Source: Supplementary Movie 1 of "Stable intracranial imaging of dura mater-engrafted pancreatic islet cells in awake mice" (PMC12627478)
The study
The authors transplant isolated pancreatic islets onto the dura mater, the outermost meningeal layer of the brain, of recipient mice under a glass cranial window. They then image the grafts by confocal microscopy, in awake, head-fixed mice that can move in an air-floated cage or under anaesthesia.

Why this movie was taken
It belongs to the recordings used to measure red blood cell (RBC) velocity in graft vessels, made about 6 weeks after transplantation. This mouse is awake; other movies show the anaesthetised condition. For these experiments the islets came from non-transgenic mice, so green is not a calcium signal. Green is injected FITC-dextran (2000 kDa), marking the vessel space; red is DiD, a far-red dye on injected RBCs, so only labelled cells are seen. Single panel, single confocal plane, acquired at 55.5 frames per second (18 ms per frame) and displayed at 10. The printed number is the frame number. A title card opens the file. Scale bar 20 µm.

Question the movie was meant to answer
How do labelled red blood cells behave in the vessels of an islet graft in an awake mouse?

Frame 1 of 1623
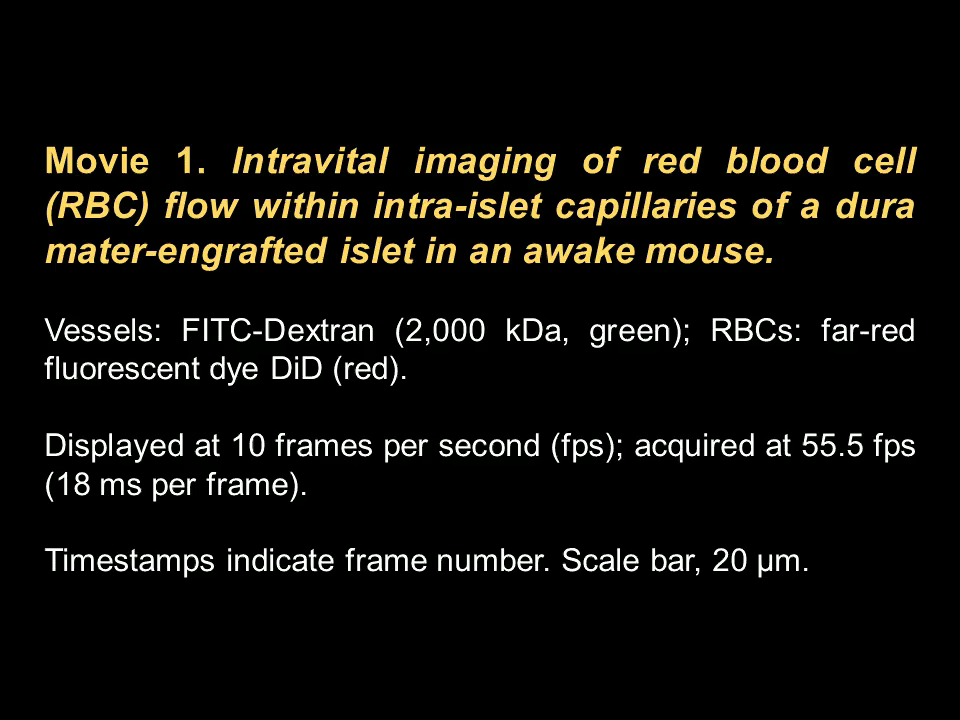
A pancreatic islet is a small endocrine organ whose beta, alpha and delta cells sit against a dense network of fenestrated capillaries. Beta cells sense glucose arriving in that blood and release insulin back into it, so red cell flow sets both oxygen and nutrient delivery and hormone export. Isolation cuts an islet off from its arterioles; in other transplant sites, grafts typically regain perfusion over one to two weeks as donor and host endothelium sprout and join. Here the host supply would come from the vessels of the dura, which, unlike brain capillaries, largely lack a tight blood–brain barrier.

About six weeks after grafting, the experiment asks how red cells travel through this rebuilt network in an awake mouse, without anaesthetic effects on heart rate, blood pressure and vessel tone. The 2000 kDa FITC-dextran should stay mostly in plasma and outline the lumens, while DiD in the membranes of a subset of red cells makes them tracers of speed and route. Unlabelled cells will go uncounted, so an absence of DiD will not mean an absence of flow.

This opening frame is only the title card, so the graft's perfusion, vessel pattern and red cell motion cannot yet be judged.

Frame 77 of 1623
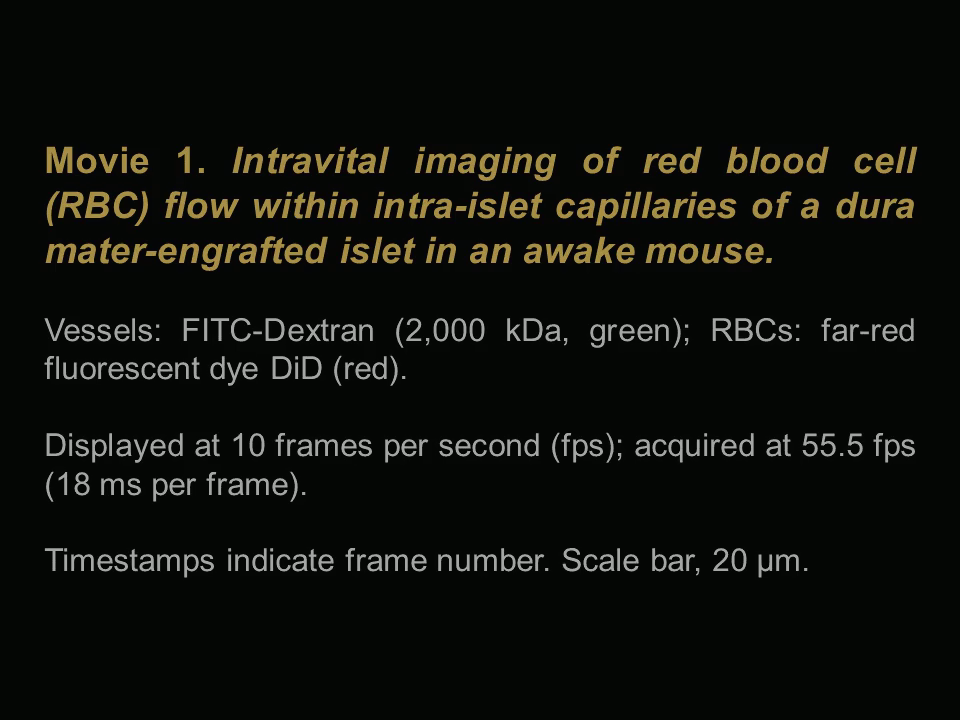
The graft has not yet come into view: the title card is only beginning to fade, and no vessel or red cell can be made out, so this interval says nothing about perfusion. The dimming is an editing transition, not a change in FITC-dextran or DiD.

The card does specify that the vessels are intra-islet capillaries, the exchange vessels beside the endocrine cells, rather than the dural vessels feeding them. In capillaries of other tissues, red cells commonly travel at a few tenths of a millimetre to about one millimetre per second. At 18 ms per frame, a cell moving at 0.5 mm/s would advance about 9 µm between acquired frames, little more than a mouse red cell's diameter. Slow cells should therefore be traceable one by one, while fast ones may jump or streak. Which applies to this graft remains to be seen.

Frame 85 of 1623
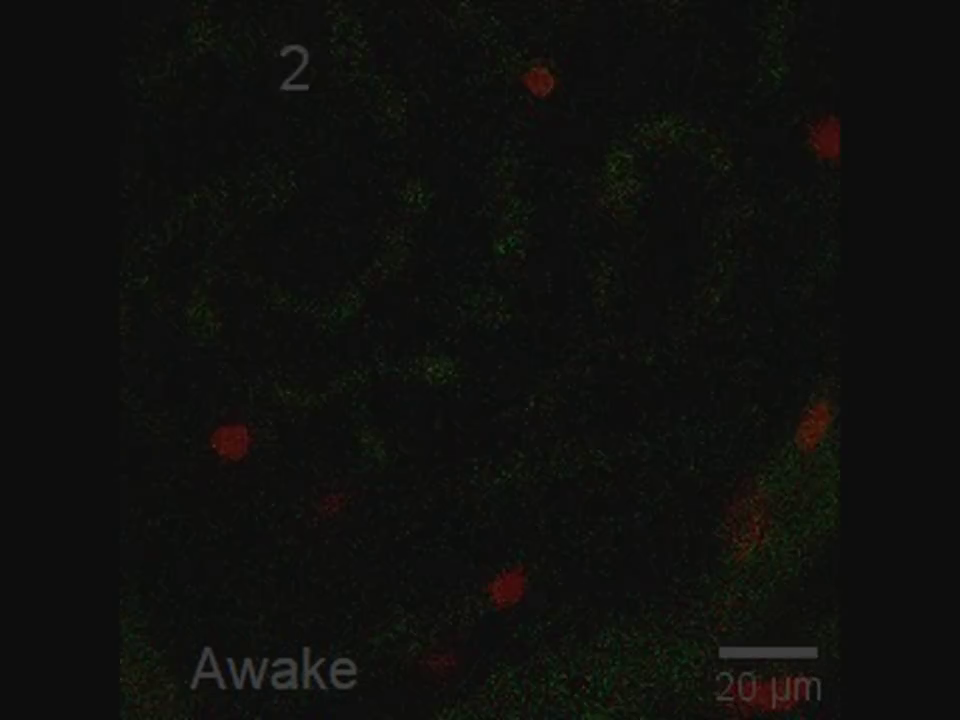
The graft is carrying blood, or at least holds plasma and red cells that have reached it from the host circulation: injected FITC-dextran fills narrow, winding vessels roughly 5–8 µm wide, and DiD-labelled red cells lie scattered among them. The tortuous loops around dark, dextran-free tissue fit islet capillaries, where endocrine cells would lie within a short diffusion distance of plasma. Several labelled cells are about 6–7 µm across, nearly as wide as these lumens, so they would probably have to pass in single file. Fainter ones probably sit partly outside the confocal plane.

A much broader vessel, about 19 µm wide or more, curves along one side, with elongated red cells near its margin. Backscatter in the companion recording of this field places it outside the islet's bright rim, so it is a vessel of the dura beside the graft and not an islet capillary. Whether it feeds or drains the graft cannot be told.

Only one acquired image is visible as the movie fades in, so neither speed nor direction can be judged yet.

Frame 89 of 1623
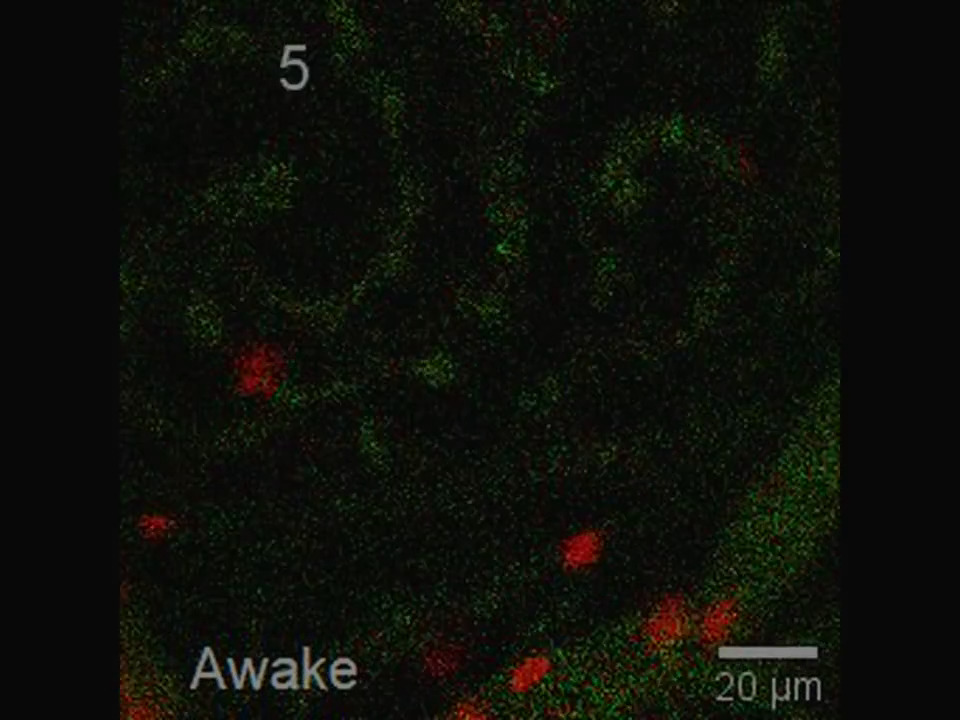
The blood is now clearly moving: within three acquired images, about 54 ms, nearly all the DiD-labelled red cells change position, while the FITC-dextran loops of the graft stay in place. A shift of the awake animal's tissue would have carried the vessels along too, so the cells are being driven by blood flow, which settles my earlier doubt about whether this was merely retained plasma.

Outside the graft's rim, a discrete cell in a narrow dural vessel advances about 18 µm toward the broad vessel, roughly 0.34 mm/s if it is the same cell. In the broad vessel the labelled cells have left the upper stretch and a different group lies lower along its margin. That group cannot be matched to the first, because a fast lumen could exchange all its cells in this time.

One faint cell site beside the broad vessel looks unchanged, perhaps a slow or stalled cell, or a new cell at the same spot. The stronger dextran signal is only the fade-in finishing.

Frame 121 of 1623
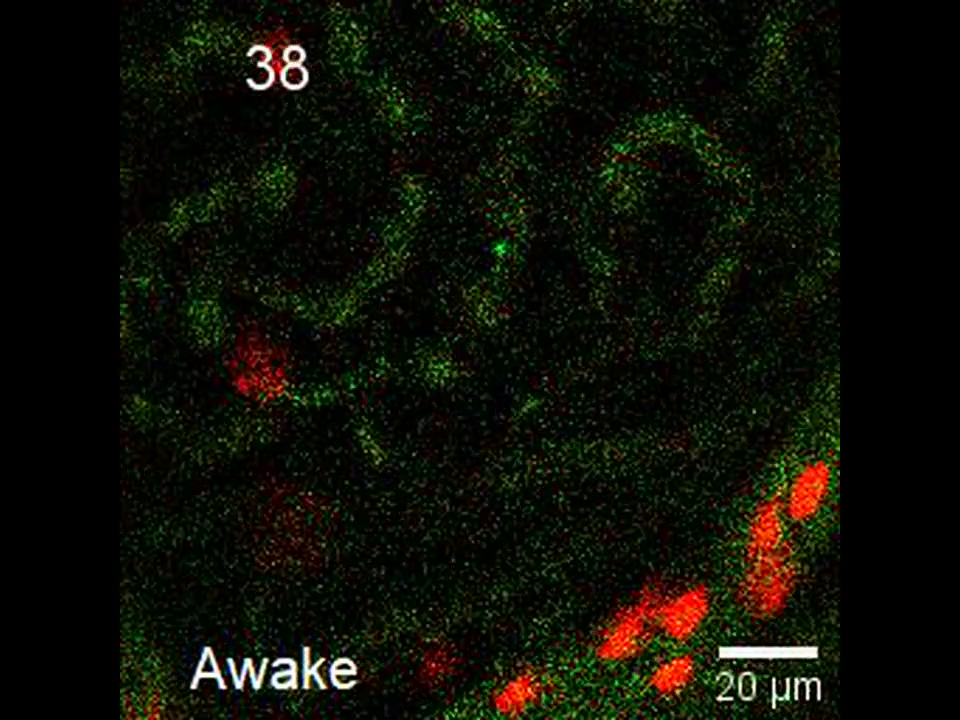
Red cells stream in single file and in a fixed direction through each graft capillary, so single cells can now be followed over successive 54 ms steps. One rounds the winding loop toward the central capillary, advancing about 24 and then 22 µm (0.4 mm/s). Another follows a capillary that climbs from beneath the arch toward the arch's outer shoulder, at a similar pace. The arch itself carries a cell from the base of its inner limb to just beyond its outer shoulder in a single step, some 45–50 µm or nearly 0.9 mm/s if it is one cell. Neighbouring capillaries thus differ about twofold in speed, while their dextran-filled lumens show no clear dilation or constriction.

In the broad dural vessel, labelled cells thin to one or two or fewer, then at least six appear together, most elongated along its axis, probably by shear. Only some red cells carry DiD, so this cluster more likely reflects chance spacing than a surge.

The faint body beside that vessel stays put throughout, so a new cell at each look is unlikely. It lies outside the graft's rim and may be a trapped red cell or another cell that took up DiD.

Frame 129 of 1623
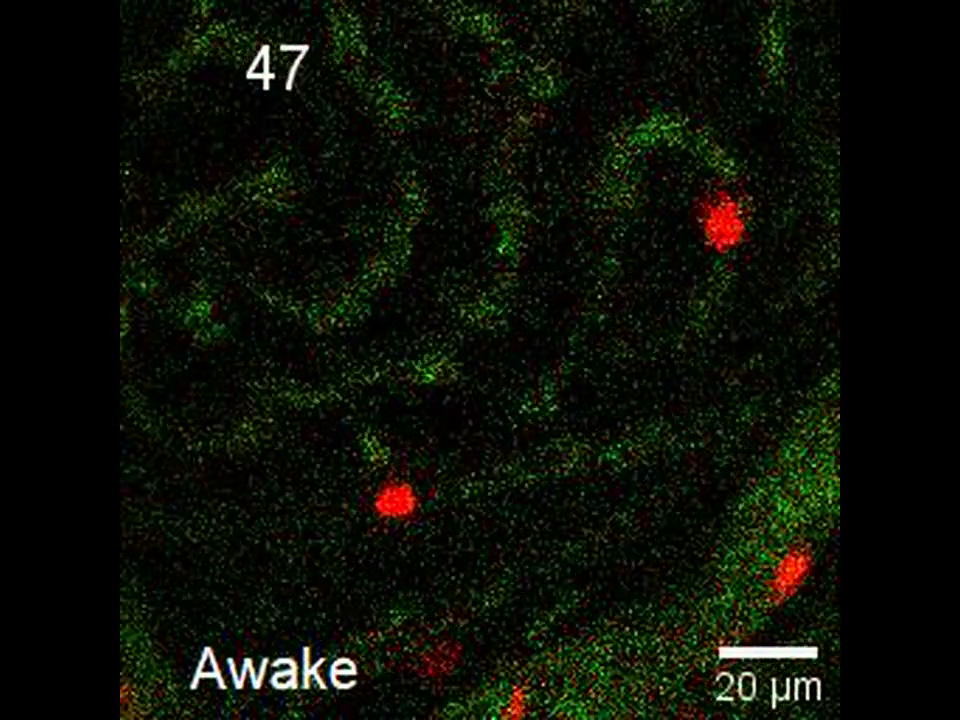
Flow clears the broad dural vessel quickly: the cluster of six or more DiD-labelled red cells is gone three acquired images (54 ms) later, leaving one or two. Unless they slipped out of the confocal plane, some must have travelled roughly 55 µm or more, about 1 mm/s or faster. The FITC-dextran-filled lumen persists, consistent with a sparse run of labelled cells rather than a pause in flow.

Along the nearly straight vessel that follows the inner edge of the graft's rim, a cell moves some 53 µm in 54 ms, about 1 mm/s, away from the broad vessel. The rim vessel is thus clearly faster than the winding capillaries inside.

A cell on the arch's inner shoulder has left by the next step, and a faint one lies along the branch beyond the outer shoulder, in keeping with inner-to-outer flow. Another cell comes into focus just below that shoulder and keeps nearly the same place for a further 54 ms. This spot is off the arch's lumen, so it is probably a separate capillary surfacing there, not the arch cell slowing.

The faint body outside the graft still does not move.

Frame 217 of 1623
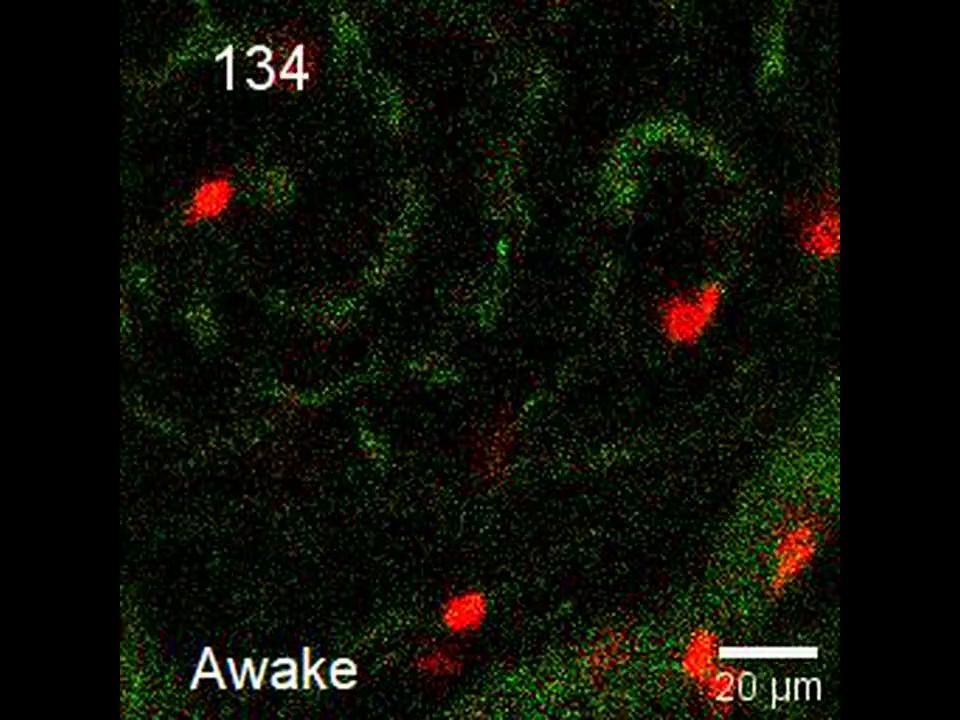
Flow through the graft continues over about 1.6 s along fixed one-way routes, while the FITC-dextran-filled vessels keep their layout and show no clear change in calibre. In the central capillary a cell climbs about 27 and then 29 µm in successive 54 ms steps (0.5 mm/s), passing beside a small FITC-bright speck. Beneath the arch, cells repeatedly travel toward its outer shoulder at about 0.4 mm/s. The red cell now lying there with a narrow extension belongs to this traffic; it may be bending into a turn or have a second cell close behind. Along the rim, cells run away from the broad vessel at 0.6–0.8 mm/s. Some of these cells lie where a single image shows little dextran, so perfusion reaches beyond the lumens visible at any one moment.

The broad dural vessel alternates between several labelled cells and almost none, again probably reflecting chance arrival of the labelled minority.

The faint body outside the graft has stayed put for about 2.4 s, far longer than a flowing cell's transit. A bright cell in the neighbouring narrow vessel passes about 11 µm from it, moving some 20 µm per step, so any blockage is local.

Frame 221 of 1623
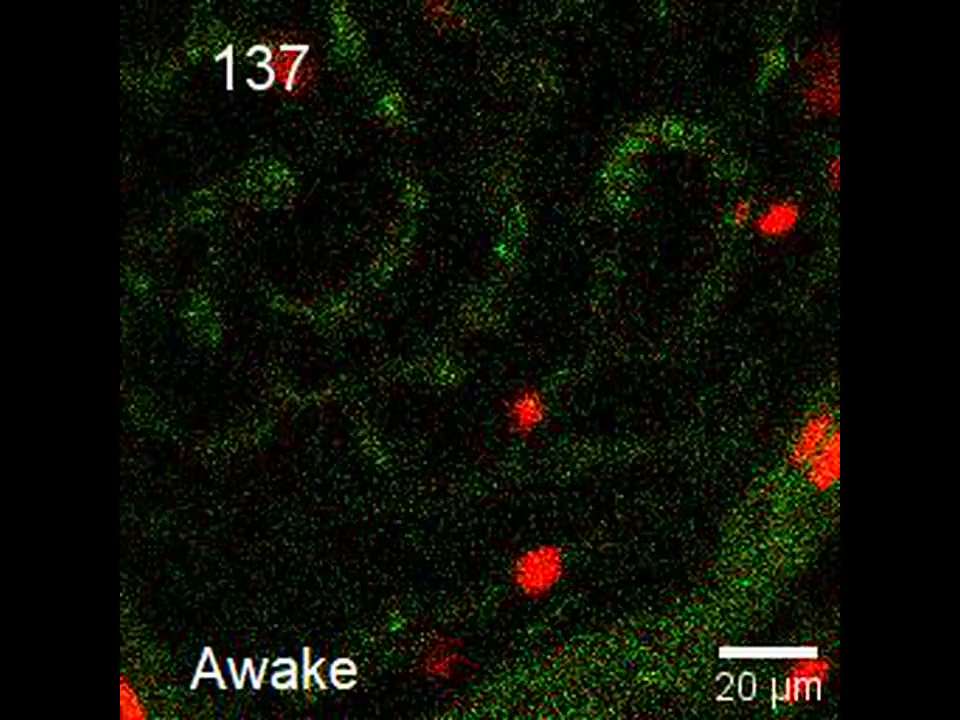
Red cells travel at different speeds in neighbouring vessels over the same 54 ms, as expected where vessels differ in resistance and driving pressure. Outside the graft, the bright DiD-labelled cell that lay beside the faint stationary body advances about 17 µm along its narrow dural vessel, continuing its earlier heading at just over 0.3 mm/s. The faint body stays behind, so flow continues past it in a separate lumen.

Beneath the arch, the cell with the extension has moved on toward the graft's edge: a bright cell now lies beyond the arch's outer shoulder, about 28 µm farther along the same capillary (0.5 mm/s). A small, fainter companion sits just short of it. This may be a second cell in close succession, or one surfacing from the separate vessel that comes into focus there.

The broad vessel has exchanged its labelled cells for a pair near its upper stretch. They cannot be matched to the earlier cells, since this lumen turns over within one such step, so its speed and direction remain open.

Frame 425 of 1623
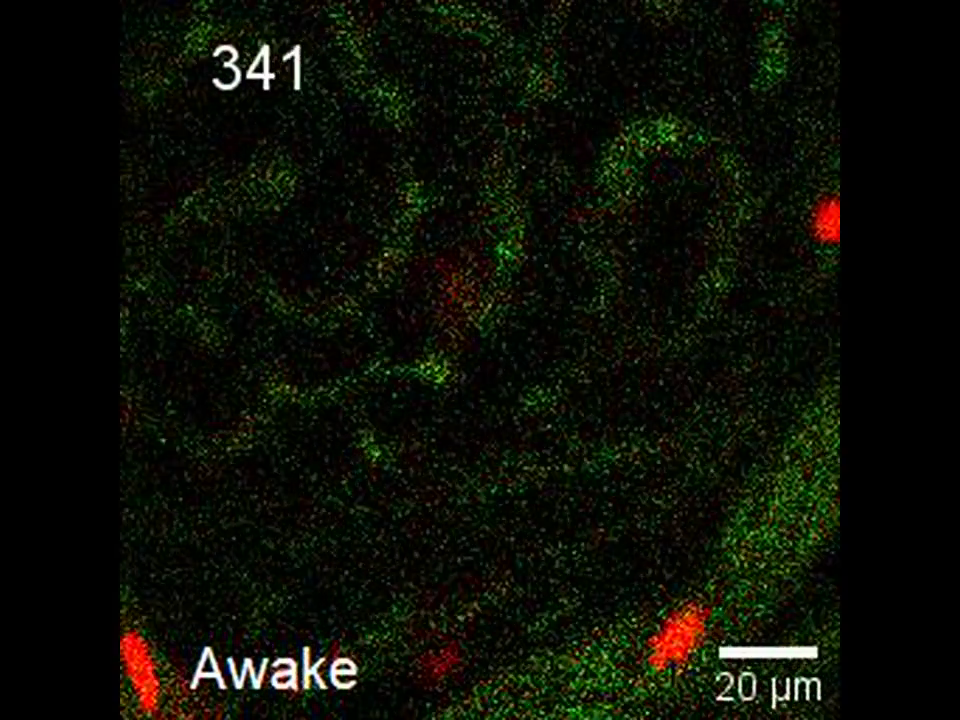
Perfusion of the graft holds steady over another 3.7 s: the dextran-filled arch and winding loops keep their course and calibre, and successive DiD-labelled red cells repeat the same one-way runs. One rounds the winding loop in about 0.16 s at 0.4 mm/s, and others climb the central capillary past the FITC-bright speck at 0.2–0.5 mm/s. Cells beneath the arch run toward its outer shoulder, and cells on the arch pass from inner to outer limb within one or two 54 ms steps. A cell at the end of the capillary beside the winding loop is gone within one to three steps each time. None of these routes is held up for long.

The broad dural vessel repeatedly carries one to three labelled cells, mostly elongated along its axis, probably successive arrivals sustained by steady flow. A second large vessel crosses the corner outside the graft and also shows an elongated cell in nearly the same place twice, probably a follower.

The faint body has persisted for about 6 s but has crept some 2 µm. A fixed tissue cell is therefore less certain; a trapped red cell edging forward or a crawling cell would also fit.

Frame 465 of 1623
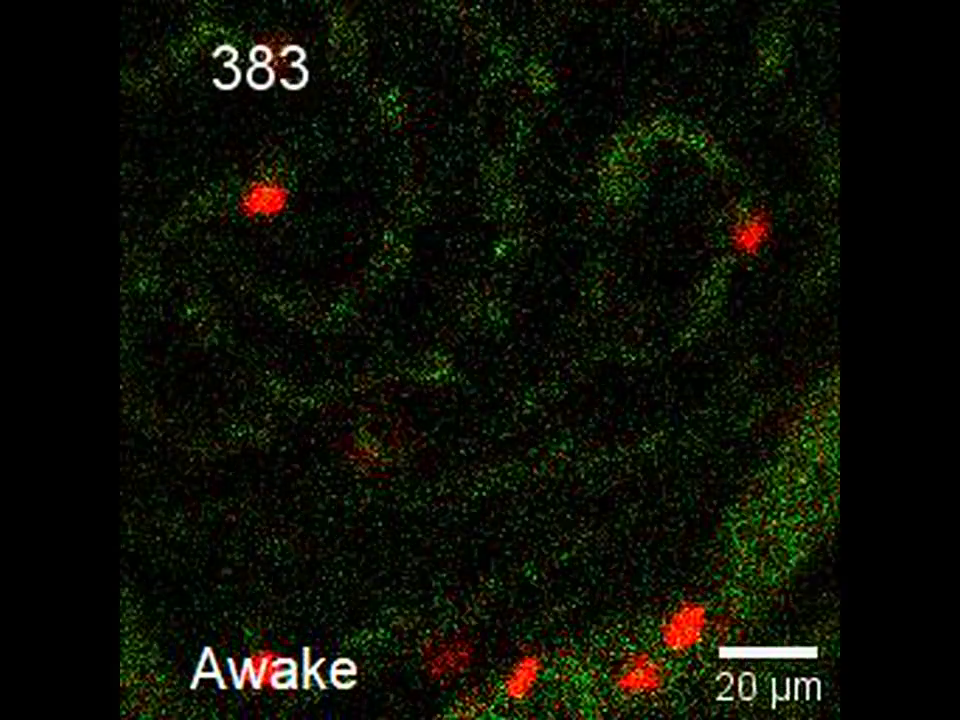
Over about 0.76 s, a short train of red cells climbs the central capillary, between the winding loops and the arch, and then leaves it empty of labelled cells. Diffuse DiD-labelled cells at its foot sharpen as they rise into the confocal plane. At least three then follow one another past the FITC-bright speck in single file, moving away from the rim in steps of about 9–22 µm per 54 ms (0.2–0.4 mm/s). The gaps between them change because each cell speeds up and slows along the way, as a narrow, bending lumen would cause. The FITC-dextran lumen remains afterward, arguing against closure.

At the end of the interval, a cell on the capillary beneath the arch advances about 22 µm toward the arch's outer shoulder. One at the end of the capillary beside the winding loop comes into view. The broad vessel goes from almost none to several labelled cells.

The elongated cell in the large vessel at the corner outside the graft was gone within 0.16 s, so it was not lastingly stalled. Only the faint body persists, now for nearly 7 s. The direction of the central capillary is no longer in doubt.

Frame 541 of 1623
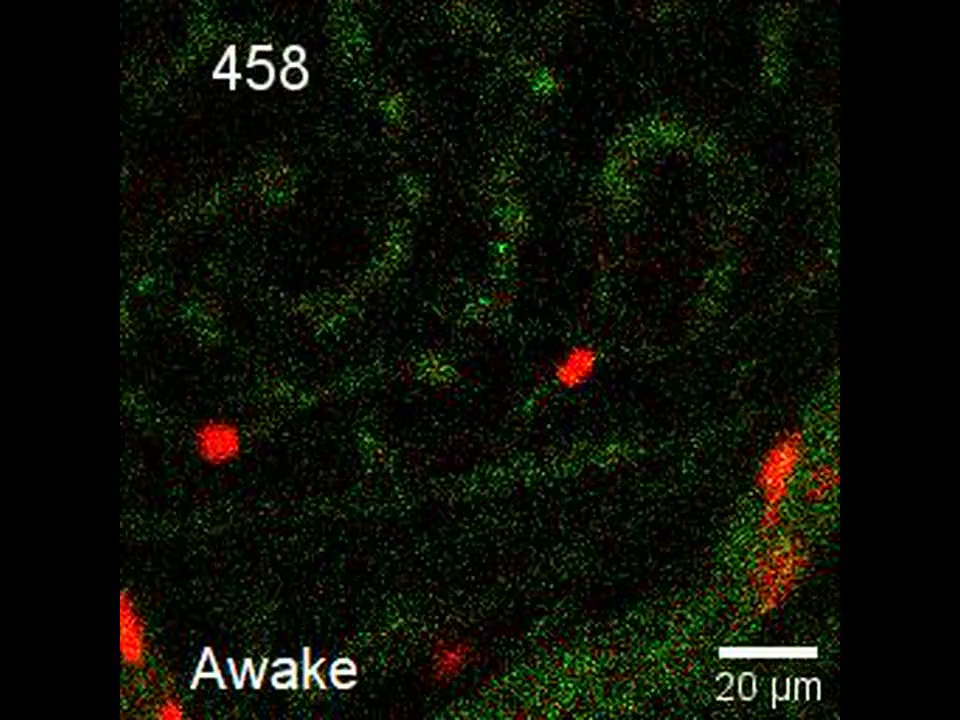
Red cells keep reusing the same routes through the graft over about 1.35 s, with no visible change in FITC-dextran vessel course or calibre. Below the arch, a compact DiD-labelled cell follows a winding capillary toward the arch's outer shoulder, advancing about 15–20 µm per 54 ms (0.3 mm/s) until it reaches the shoulder. A similar cell occupies almost the same starting stretch about 0.9 s later and moves the same way, so these are successive arrivals on a one-way path. Along the rim, a cell runs 44 and then 50 µm per step away from the broad vessel, at 0.8–0.9 mm/s. Two labelled cells beside the winding loop clear within about 0.22 s. None of these paths is lastingly blocked.

The broad dural vessel alternates between one and several labelled cells. Two bright forms there reach roughly 18 µm, far longer than a resting red cell. Cells in close file fit best, because stretching by motion during the scan should add only part of that length; shear may also elongate each cell.

The faint body persists at about 8 s, by now some 3 µm from where it began.

